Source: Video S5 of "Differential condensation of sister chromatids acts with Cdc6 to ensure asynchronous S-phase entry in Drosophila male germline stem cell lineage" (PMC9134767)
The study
The authors image histones in the Drosophila testis, in male germline stem cells (GSCs), which divide to give one GSC and one differentiating gonialblast (GB), and in spermatogonial cells, to study how chromatin is passed to daughter cells.

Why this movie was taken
It is one of a set following total H3, H4 or H2A in single living cells; this one is H2A in a GSC. Dissected adult testis, no cell-cycle arrest, spinning disc confocal, 63x, 29°C. Grey signal is fluorescently tagged H2A driven by nanos-Gal4 in early germ cells (results say eGFP; methods also mention mCherry). Single panel. Yellow asterisk: hub (niche); the future GSC side faces it, the future GB side is away. Orange dashed line apparently outlines the cell; green and red dashed circles are drawn annotations, not markers. Magenta numbers are time, -10 to 05, unit not printed, probably minutes. Orange bar probably 5 µm (Figure 1).

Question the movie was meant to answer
How is H2A distributed as a GSC divides?

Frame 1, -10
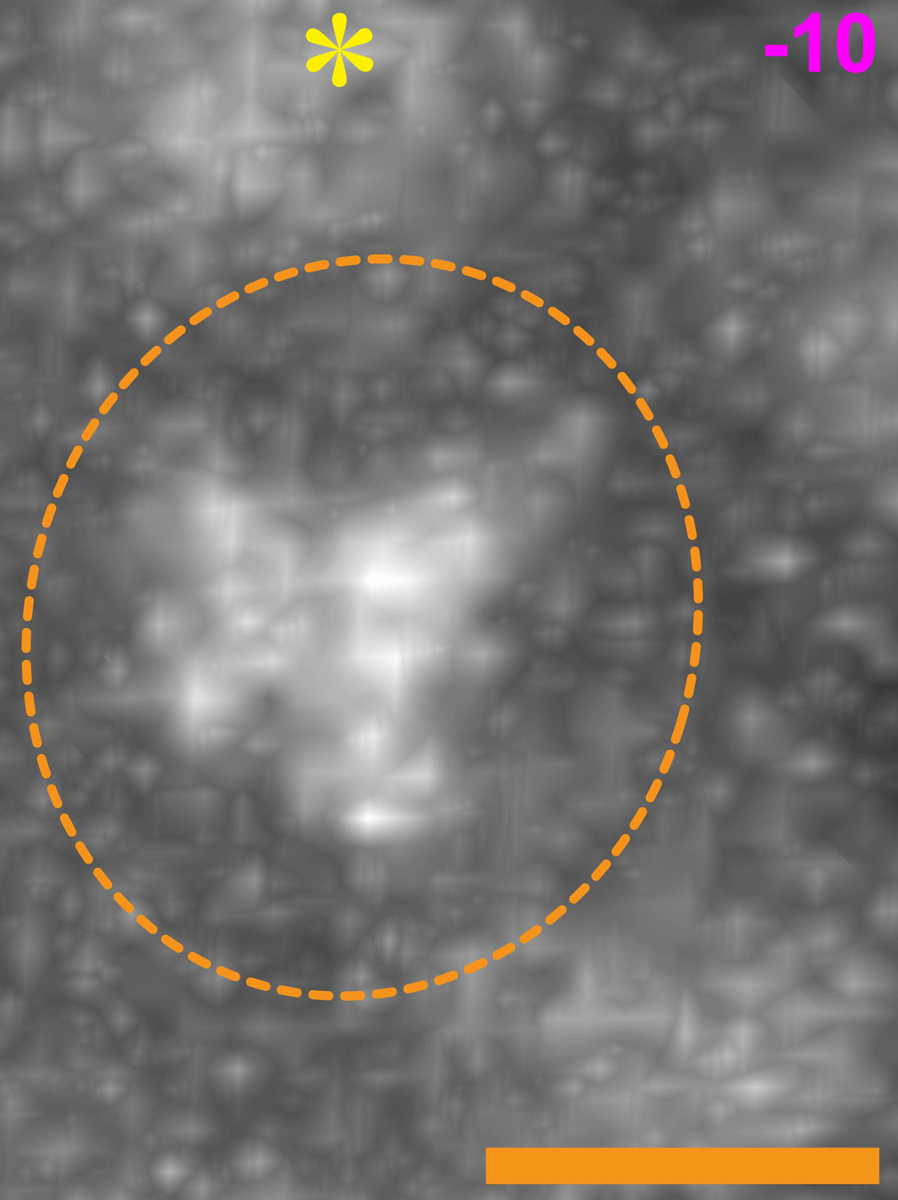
The germline stem cell (GSC) sits against the hub, the somatic niche whose signals keep it a stem cell. From other work, its spindle usually lies perpendicular to the hub (PMC4391501), so the daughter left next to the niche stays a GSC while the displaced one becomes a gonialblast. Both daughters inherit the same genome, but perhaps not the same histones: tag-switch imaging found about 1.9 times more old H3 on the GSC side at telophase (PMC10174566), whereas a group tracking endogenously regulated H3.1 reports symmetric segregation (PMC12993950), so the point is disputed. H2A sits in the nucleosome as H2A–H2B dimers, which exchange more readily than the H3–H4 core, so it need not follow H3 and H4 in any case. The tagged H2A here reports total labelled H2A rather than old versus new, and the test is whether the two separating chromatid sets carry equal amounts.

The GSC has not yet segregated its chromosomes. Its H2A is concentrated in one irregular, lobed mass about 5 µm across with dense clumps, surrounded by a much dimmer cytoplasm, and there is neither a compact plate nor two separate sets. That suggests condensing chromosomes in prophase or prometaphase, although clumpy G2 chromatin would look similar at this resolution. The uneven brightness within the mass probably reflects local compaction and focus, so it says nothing yet about inheritance.

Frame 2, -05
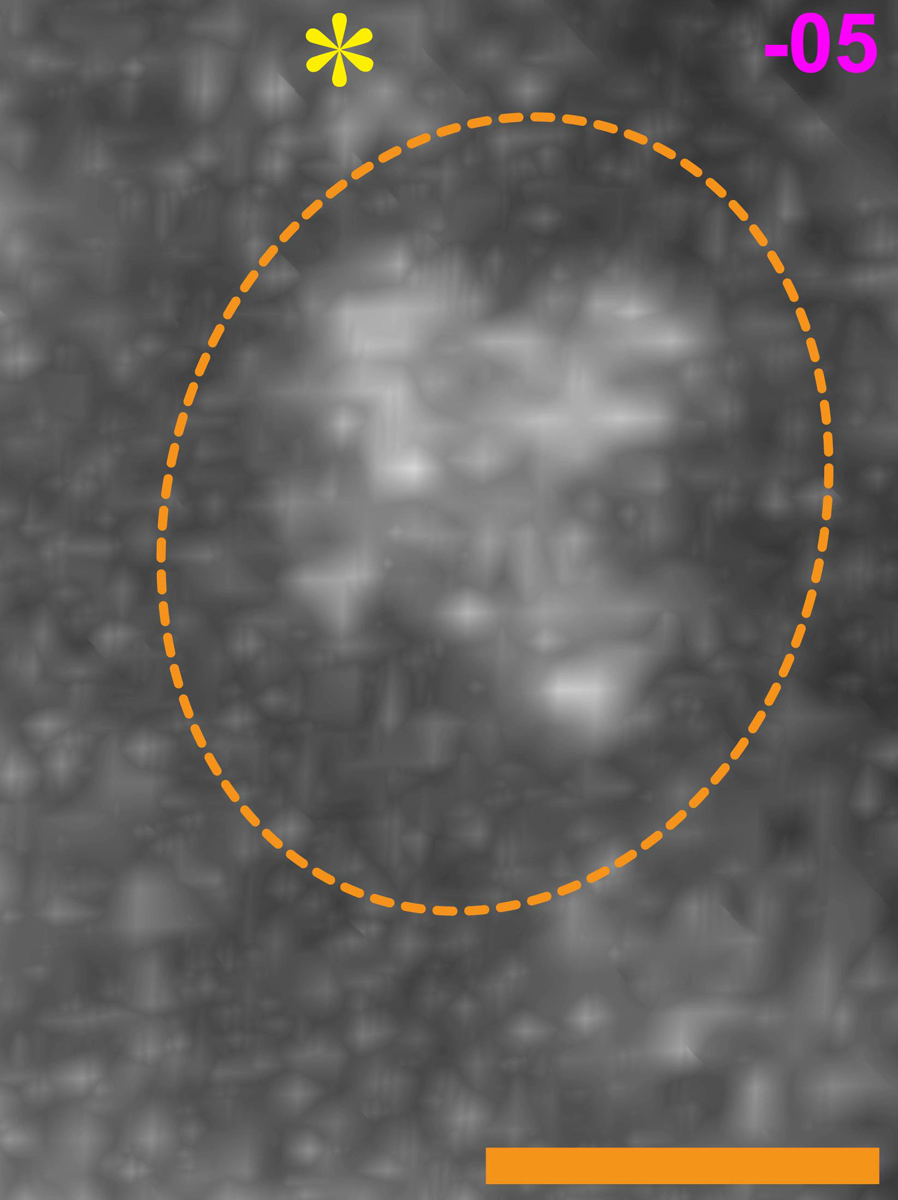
The GSC still holds all its chromosomes in one undivided group, but their chromatin has spread from one dense, lobed mass into several H2A-rich clumps with dimmer gaps between them, and a deep notch has opened on the side away from the hub. This fits prophase or early prometaphase: condensin compacts each chromosome, leaving gaps between them, before kinetochore microtubules gather them into a plate. The group now spans about 6.4 by 5.5 µm with no plate, so alignment has probably not been achieved. A rotated nucleus or a different optical section could give the same pattern, so late G2 is not excluded.

The chromatin looks dimmer, yet nothing suggests that H2A has left it. The H2A-rich area has grown by about 40% while its mean brightness above the cytoplasm has fallen by about 30%, so the summed signal is almost unchanged: the same H2A is spread more thinly. About two thirds of it lies in the hub-facing half of the drawn cell, but sister chromatids have not separated, so this is chromosome position within the cell, not unequal inheritance.

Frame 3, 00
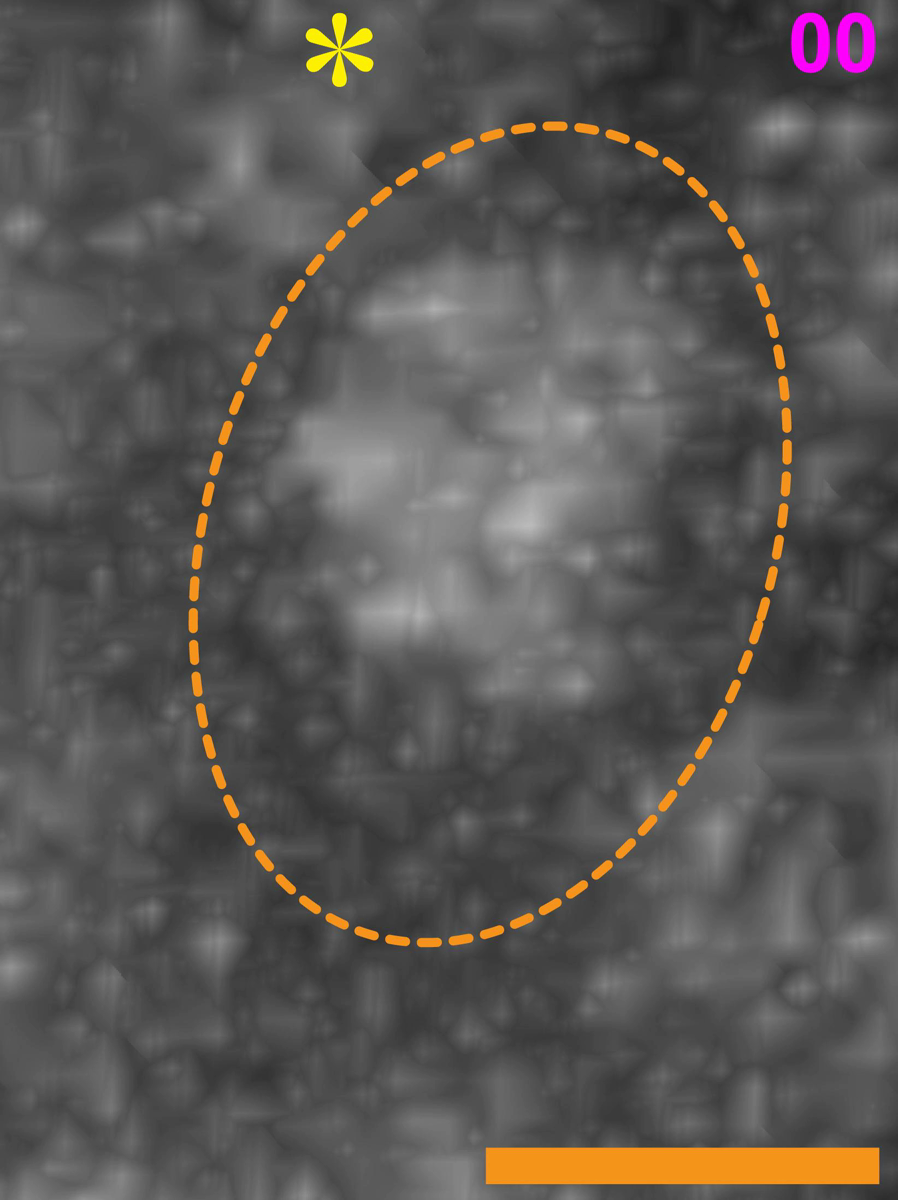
The GSC still has not segregated its chromosomes at clock 00. Its H2A remains in one undivided territory about 5.5 µm across, with neither a tight metaphase plate nor two separating sets. The clumps have changed places: the notch on the side away from the hub has filled in, and the bright clump that lay farthest from the hub is gone, leaving a rounder group of almost the same area. Chromosomes being moved by microtubules in prometaphase could rearrange this way, but a rotated nucleus or a shift in focus would also do it.

The chromatin is fainter but not less condensed. Its brightness above the cytoplasm has fallen by about 14% and the surrounding background has dimmed as well, while the contrast between clumps and gaps, relative to the mean, is the same as five units earlier. So prophase or prometaphase remains the better reading, without excluding late G2. A plate seen face-on could also look broad, though that would not fit the usual spindle axis toward the hub. The chromatin still lies mostly in the hub-facing half of the cell, but this is position, and inheritance cannot be judged until sister chromatids part. The narrower drawn outline hints at cell elongation, but no membrane marker confirms it.

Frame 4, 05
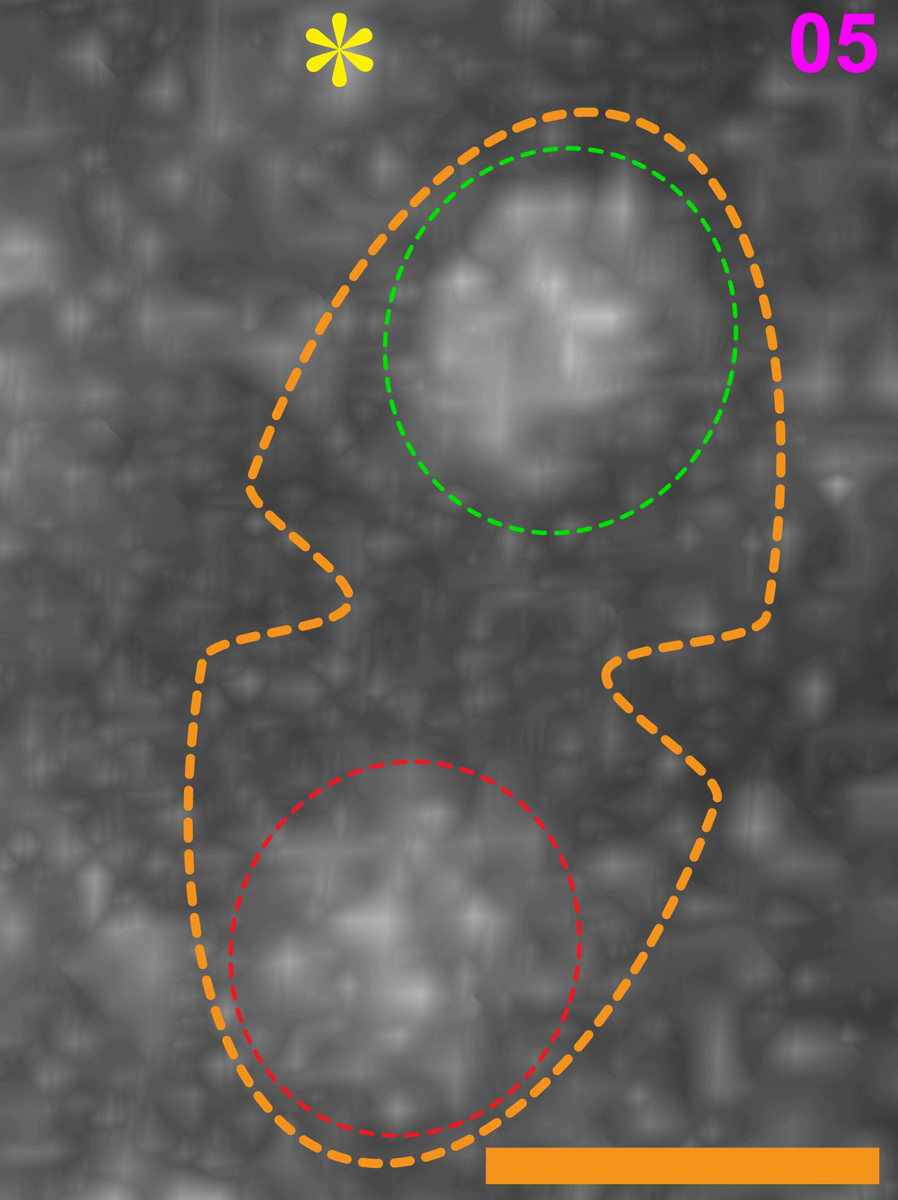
The GSC has segregated its chromosomes: the single H2A-rich territory has become two sets about 8 µm apart, one near the hub for the future GSC and one far from it for the future gonialblast. Spindle forces probably pulled the sister chromatids apart after cohesin cleavage, within one interval (five minutes, if the clock is in minutes). So the cell was probably already in mitosis at clock 00, and late G2 is now unlikely. The separated sets and the H2A-poor gap between them fit late anaphase or telophase. The waist drawn in the outline implies a cleavage furrow, but no membrane marker shows it.

Both sets carry much H2A, and together they hold about 90% of the signal of the undivided chromatin. The hub-side set is about 20% brighter on average and has a smoother edge, while the distal set is slightly larger and more ragged. Summed over each whole set above local background, the hub side holds roughly 1.1 to 1.3 times as much, depending on where the set and background are drawn. In symmetrically dividing spermatogonia, ratios up to about 1.2 count as equal for tagged H3 (PMC10174566). A strong bias is therefore unlikely in this cell, but a small excess on the GSC side is neither shown nor excluded, because depth and focus could produce it.

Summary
The germline stem cell (GSC) divides next to the hub so that one daughter stays in the niche and the other is displaced to become a gonialblast. Tagged H2A, carried in nucleosomes, marks the chromatin handed to each. At clock -10 the cell held one dense, lobed chromatin mass about 5 µm across. By -05 this had spread into several clumps with gaps between them, over about 40% more area but with the same summed H2A. By 00 the clumps had rearranged into a rounder, fainter, still undivided territory, no less clumpy once its lower brightness is allowed for. No tight plate was captured, so late G2, prophase and prometaphase could not be separated from single frames. At 05 there were two H2A-rich sets about 8 µm apart, one toward the hub and one away, with an H2A-poor gap between them. Segregation therefore took place between 00 and 05, which makes it likely that the cell was already in mitosis at 00. The sets' wide separation and the drawn waist fit late anaphase or telophase, although cytokinesis itself was not shown. The spindle and cohesin cleavage are inferred from known mitosis.

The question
For this one cell, H2A is shared nearly equally. At clock 05, the only informative frame, the hub-side set holds roughly 1.1 to 1.3 times the summed, background-corrected H2A of the distal set. Measured the same way, the two other total-histone GSC movies of the set give about 1.4 to 1.8 and 1.8 to 2.3, and a division with no hub marked, probably a spermatogonium, gives 1.0 to 1.15. So a bias as large as in those GSCs would have been seen here, while a small GSC-side excess cannot be excluded, because depth, focus and background also change brightness. Frames -10 to 00 precede sister separation and cannot show inheritance. One division seen in one view is not enough; summed signal through whole volumes from many divisions is needed. The tag reports total labelled H2A, so even equal amounts would not show how old and new H2A are divided; from other work, H2A shows an overall symmetric inheritance pattern in these stem cells (PMC9640340). Whether old H3 is itself asymmetric here is disputed (PMC10174566, PMC12993950).

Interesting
1. The two chromatin sets differ in outline at 05: the hub-side set is smoother-edged and slightly smaller, the distal set more ragged, while their internal clumpiness is alike. The daughters may decondense at different times. Confidence is low, since focus and a brighter background beside the distal set could explain it. Full z-stacks with a DNA dye, a lamin marker and phospho-H3 would test this.

2. The chromatin occupies about 40% more area at -05 and 00 than at -10, with little change in total H2A at -05, and no plate is seen before the sets appear, each already about 4 µm across. The chromosomes may spread as the nuclear boundary opens, and a brief compact plate may fall between samples. Confidence is moderate for a missed stage and low for the spreading, which a rotated nucleus could mimic. Imaging every 20–30 seconds with tubulin, lamin and centromere markers would resolve it.

3. The outline lengthens between -10 and 00, from about 9.6 by 8.6 µm to 10.8 by 7.3 µm, within a few degrees of the eventual division axis, before chromosomes separate. The niche contact might shape the cell or help orient its spindle. Confidence is low, because the outline is drawn and the section may shift. A membrane marker with labelled centrosomes, with and without E-cadherin at the hub contact, would test this.

